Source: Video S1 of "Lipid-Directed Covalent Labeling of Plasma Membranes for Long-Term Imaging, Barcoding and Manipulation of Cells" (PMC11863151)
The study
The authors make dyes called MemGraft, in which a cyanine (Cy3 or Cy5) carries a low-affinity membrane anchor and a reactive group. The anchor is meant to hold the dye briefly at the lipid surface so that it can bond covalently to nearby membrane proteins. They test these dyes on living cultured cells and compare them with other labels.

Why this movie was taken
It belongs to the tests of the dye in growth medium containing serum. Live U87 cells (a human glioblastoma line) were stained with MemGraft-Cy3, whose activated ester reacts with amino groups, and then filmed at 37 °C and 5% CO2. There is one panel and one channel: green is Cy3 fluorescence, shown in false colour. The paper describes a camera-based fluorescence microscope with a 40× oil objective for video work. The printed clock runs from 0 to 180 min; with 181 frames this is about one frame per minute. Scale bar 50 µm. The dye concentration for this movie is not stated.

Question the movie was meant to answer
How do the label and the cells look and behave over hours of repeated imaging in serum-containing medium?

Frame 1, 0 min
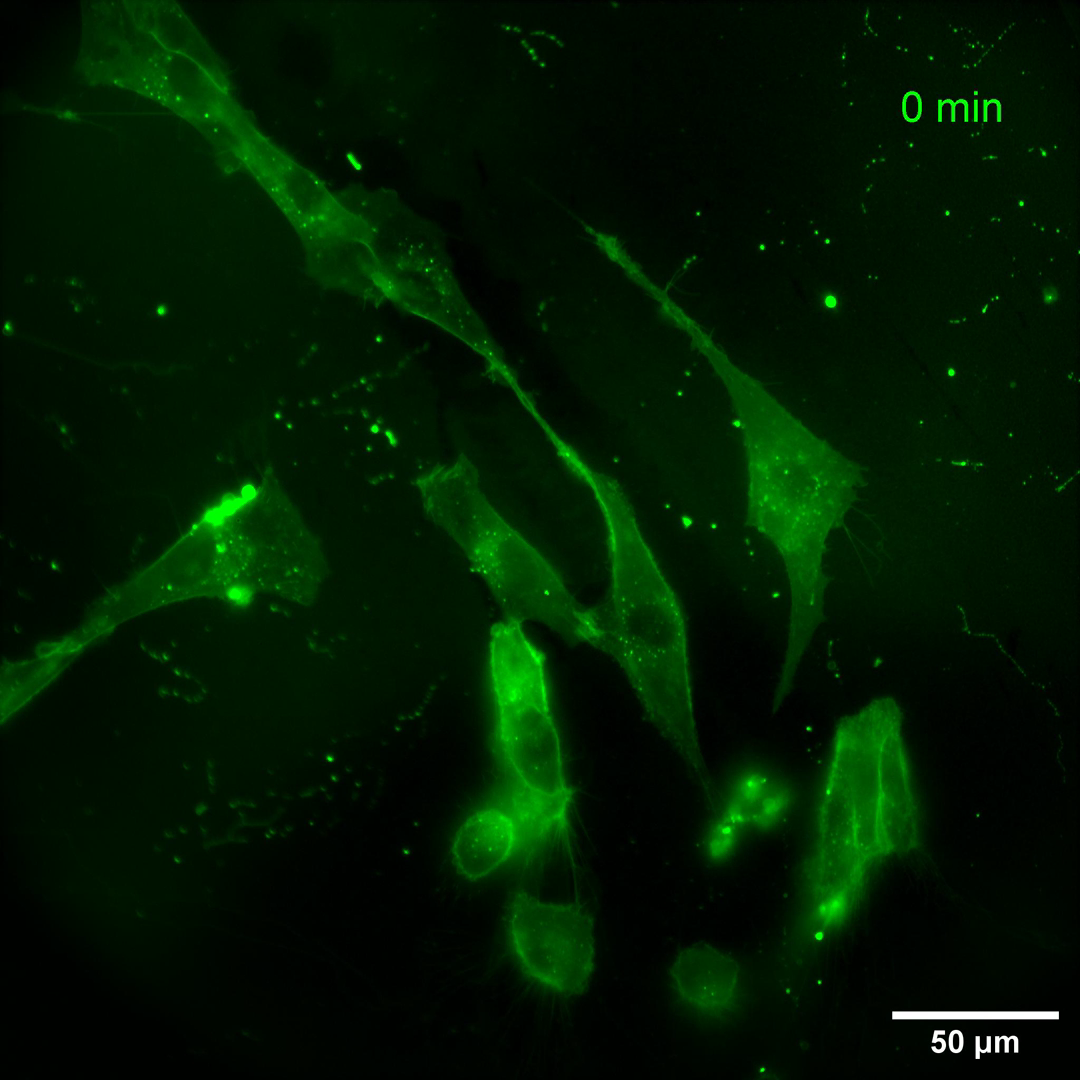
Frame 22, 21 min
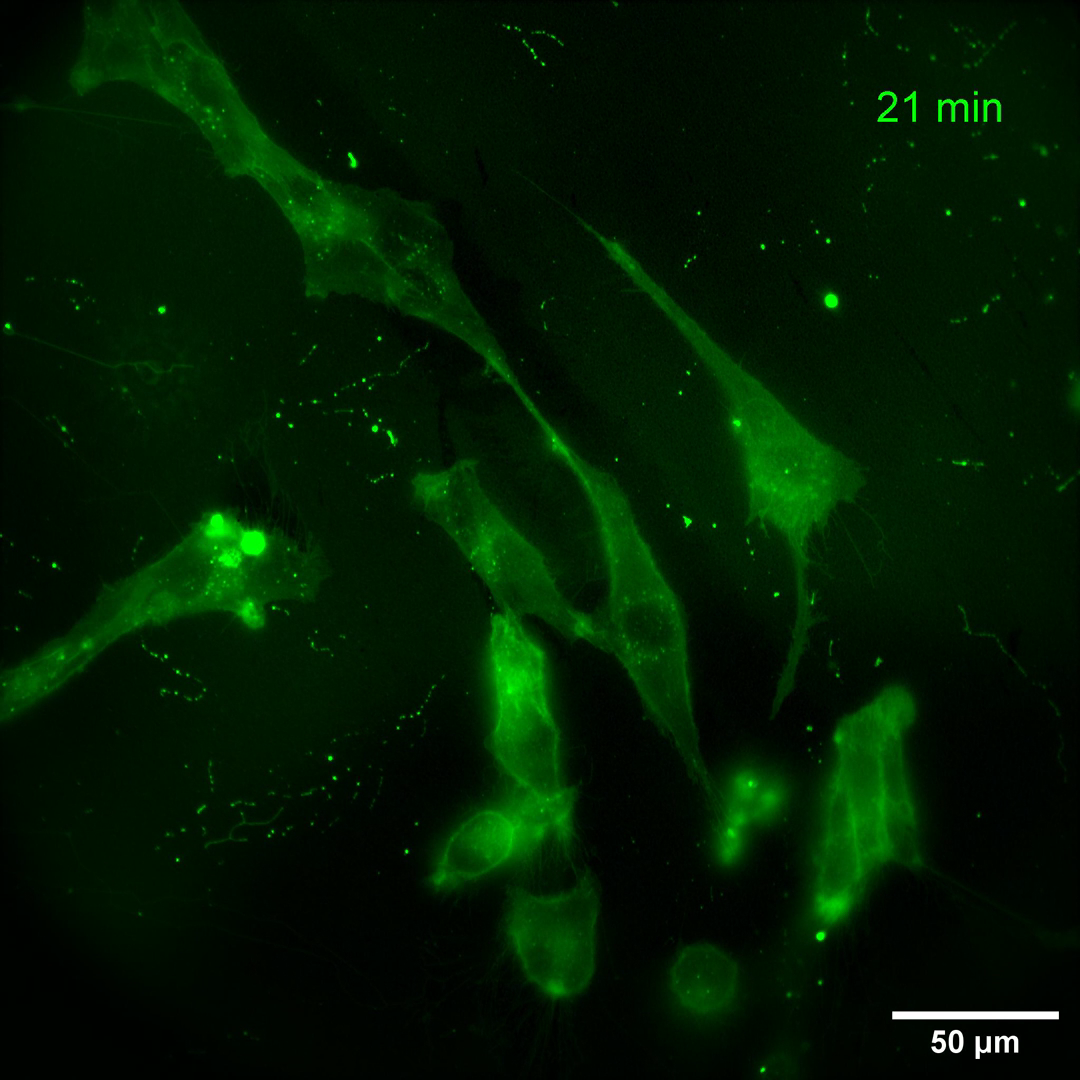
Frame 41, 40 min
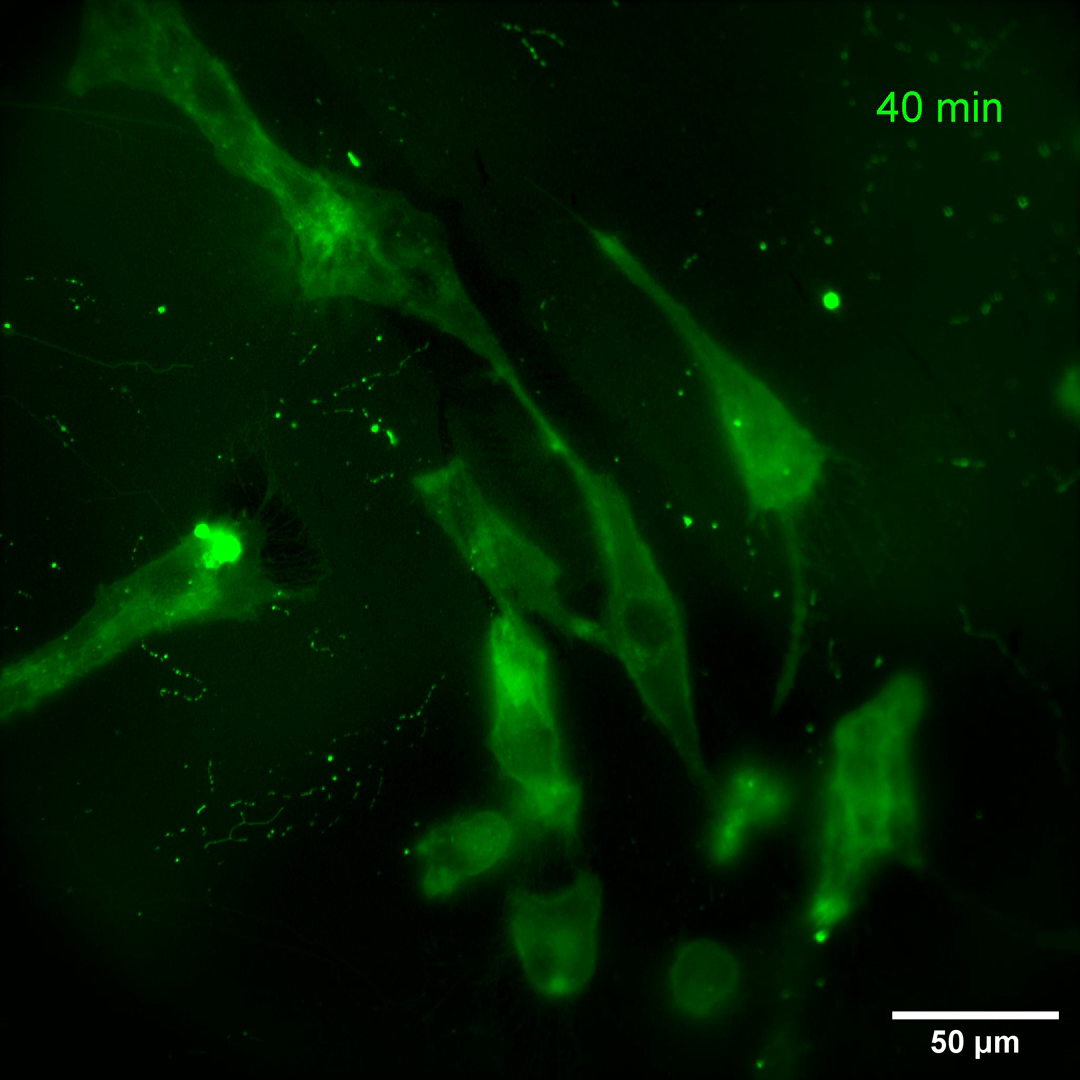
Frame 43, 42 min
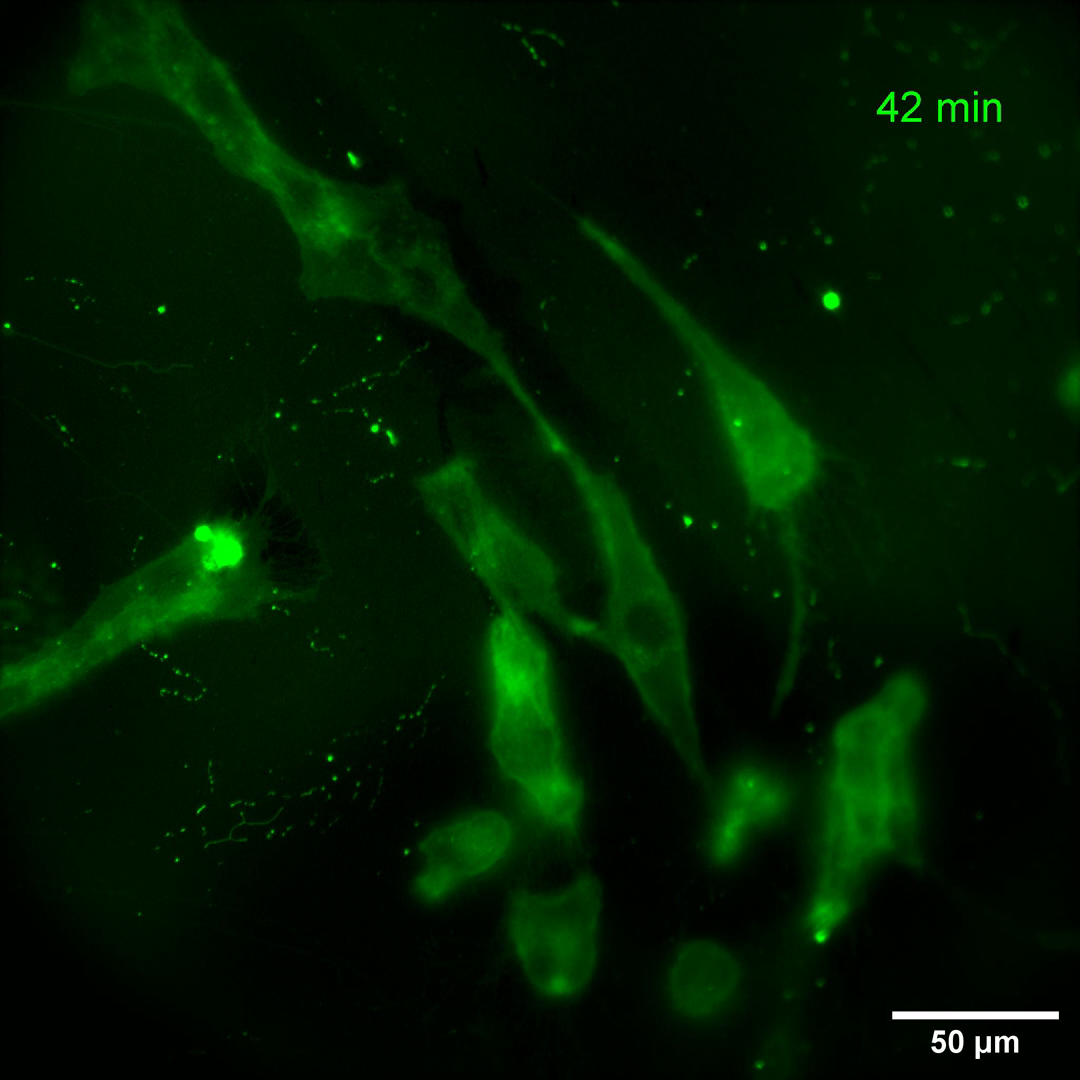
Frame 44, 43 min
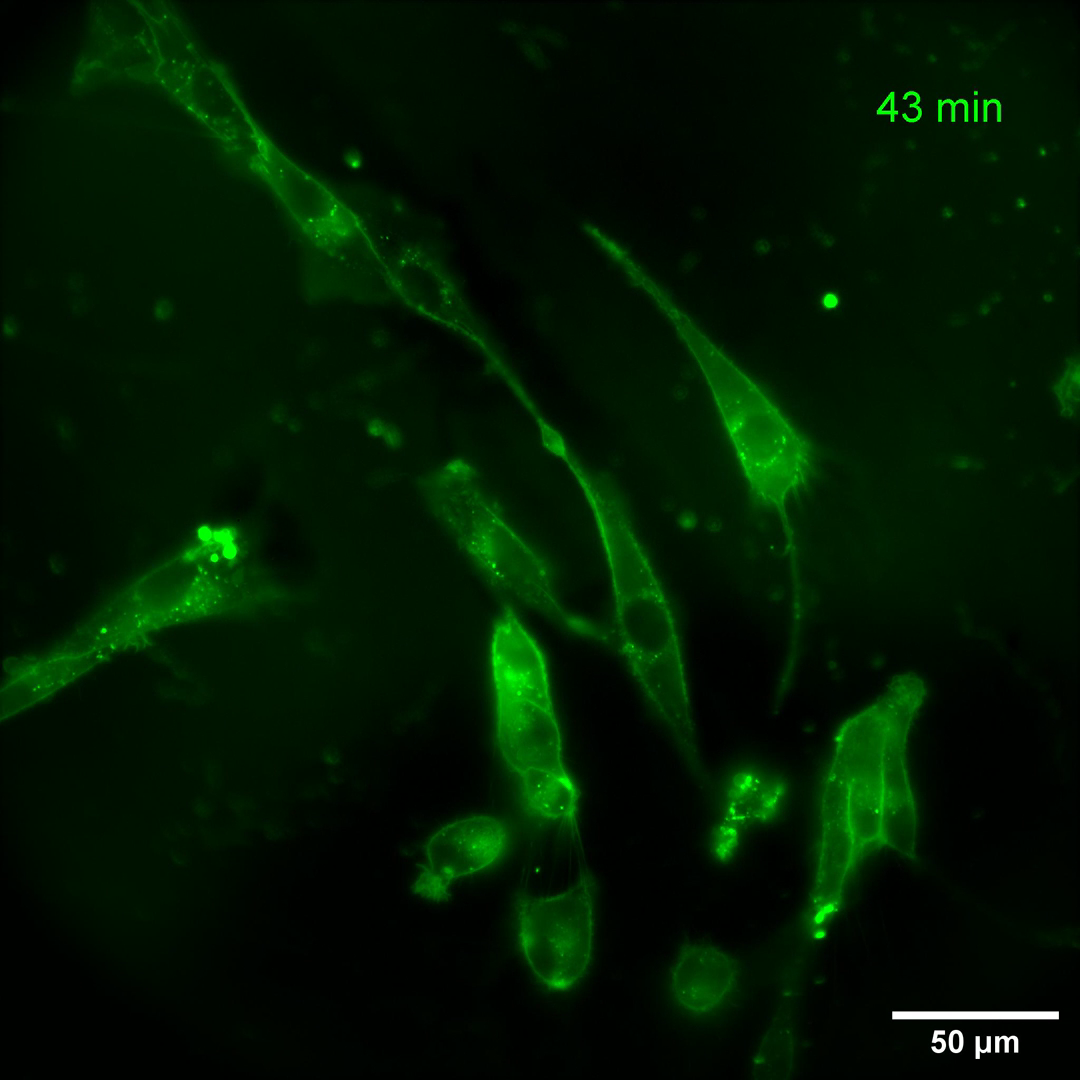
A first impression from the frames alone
Intensely labelled bodies may be engulfed apoptotic remnants that the glioma cell breaks up and disperses. Seen: a rod-like row of very bright material on the margin at 0 min becomes separate spheres by about 10-20 min. It is pulled inward during the edge recoil at 64-66 min, loosens into many puncta from 67 min, and splits into a rearward and a forward group by 103 min. A three-lobed bright cluster on bare ground between the column and the right-hand cluster stays compact and in place throughout. Established: an amine-reactive dye labels a leaky dead cell much more heavily than an intact one, because interior proteins become accessible. Inference: the spheres could be dead-cell fragments or protein aggregates taken up by phagocytosis, with the three-lobed cluster an example left uneaten. This would explain the extreme brightness, the rounding and the break-up near the nucleus better than ordinary endocytosis of surface label. Uptake itself is not resolved. Blebs or surface aggregates remain possible.

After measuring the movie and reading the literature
Bright edge clumps move inward; one loosens measurably
In 1 cultured brain-tumour cell, very bright dye-labelled clumps at the edge are drawn inward and, clearly in 1 of 3 apparent events, spread within minutes into a crowd of small dots; the film cannot show whether they are dead-cell debris or the cell's own membrane, nor whether they are inside the cell.

The decisive tests for engulfment (an inside/outside test, depth, a death marker) do not exist in this movie, so the first reader's interpretation cannot be decided. What follows concerns 1 cell.

A glioma cell at the left of Video S1 carries extremely bright bodies on its upper front margin. A rod-like row at frame 1 rounds into separate bodies by frames 10-16. When the edge recoils at frames 65-67 they slide inward, roughly 5-6 um per minute. Their bright area then nearly doubles in two minutes (1190 to 2133 px) while four control objects shrink over the same period. Resolved dots rise from 44 to 63 with a neighbouring cell unchanged, and artificial blur removes dots rather than making them. Focus and stage are steady. So in this event material does appear to spread.

The rest is weaker. By eye two more bodies turn granular, at frames 17-22 and 86-92. Measured, the first widens slightly but during focus drift that also swells a bead, and the last does not widen at all: it dims out of clipping. Thus 1 of 3 events is clear. Even there, texture and light-weighted radius do not rise, and clipping could have hidden granules beforehand. The later rear and forward groups look like separate bodies, not one mass splitting. The large balls at frames 20-43 are swollen by defocus. The ground cluster stays in place and is itself granular.

Debris or vesicle clusters picked up at the margin (about 40%) and the cell's own membrane or endosome-packed lobes (about 38%) are nearly tied; true engulfment of apoptotic remnants is about 25%. Entry is never seen, as the bodies are present at frame 1. A Video S2 cell has short-lived margin bodies without visible debris, and granules here rearrange like a neighbour's perinuclear puncta.

The source paper, in the passages and figures opened (Figs 6, 8, S11, S12, S14), does not describe these bodies, but infers uptake of membrane proteins from dead cells or exosomes. Glioblastoma cells engulfing and fragmenting labelled neutrophils have been filmed and checked by electron microscopy (PMC11217441), and resolving phagosomes are known to fragment (PMC12273632). What is left as new is an unproven example in one U87 cell, of low interest.

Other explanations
1. Own membrane (blebs, ruffles or thick lobes packed with labelled endosomes that flatten and release them): about 38%. FOR: endocytosed label in the paper; perinuclear puncta in other cells; granules rearrange per minute (0.66-0.82) like a neighbour's perinuclear puncta (0.78), unlike the ground cluster (0.98). AGAINST: long persistence and brightness far above the rest of the cell. Cannot be separated from debris here.
2. Labelled serum or matrix aggregates rolled up and carried over the cell: about 12%. FOR: label on the glass, dark footprint where the cell sat. AGAINST: many separate dots.
3. Height change plus display clipping only: about 10%. FOR: single-plane wide-field; clipping; event 3 fits this (no widening, just dimming), event 1 overlaps focus drift; event-2 texture does not rise. AGAINST for event 2: area nearly doubles while 4 of 4 controls shrink, stage focus steady, blur lowers puncta.

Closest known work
Nearest: PMC11217441 (passages opened): time-lapse of glioblastoma cells (LN229-TAZ, patient-derived) engulfing PKH26-labelled neutrophil-like cells, whose contents fragment inside, with TEM and LC3-associated phagocytosis. Same: glioma cell, bright membrane-dye cargo, fragmentation. Differs: added neutrophils, uptake proven, tumour cell then dies. Left as new here: at most an unproven U87 example without added prey.
PMC12273632 (passages opened): review; resolving phagosomes fragment by fission into vesicles; proven phagosomes in macrophages.
PMC6695441 (opened, only abstract passage returned): non-professional phagocytosis described for decades in cancer cells.
PMC11863151 (source, passages opened): static cross-colour dots.
PMC3312890 (abstract only): astrocytes engulf whole dead cells in culture.

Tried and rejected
'Three bodies loosen one after another' as a measured result: withdrawn; 1 clear, 1 weak and confounded by focus drift, 1 unsupported. One mass splitting into two groups: not supported. Stage defocus or drift as cause of event 2: rejected. Spliced or repeated frames: none noticed; one focus step at 43 to 44. Clipping as whole cause: remains possible for event 3, unlikely for event 2. Opposite-colour engulfment in Video S2: none seen by eye. Searches returned no U87 paper showing minute-scale break-up of debris; a limited search, not proof of absence.

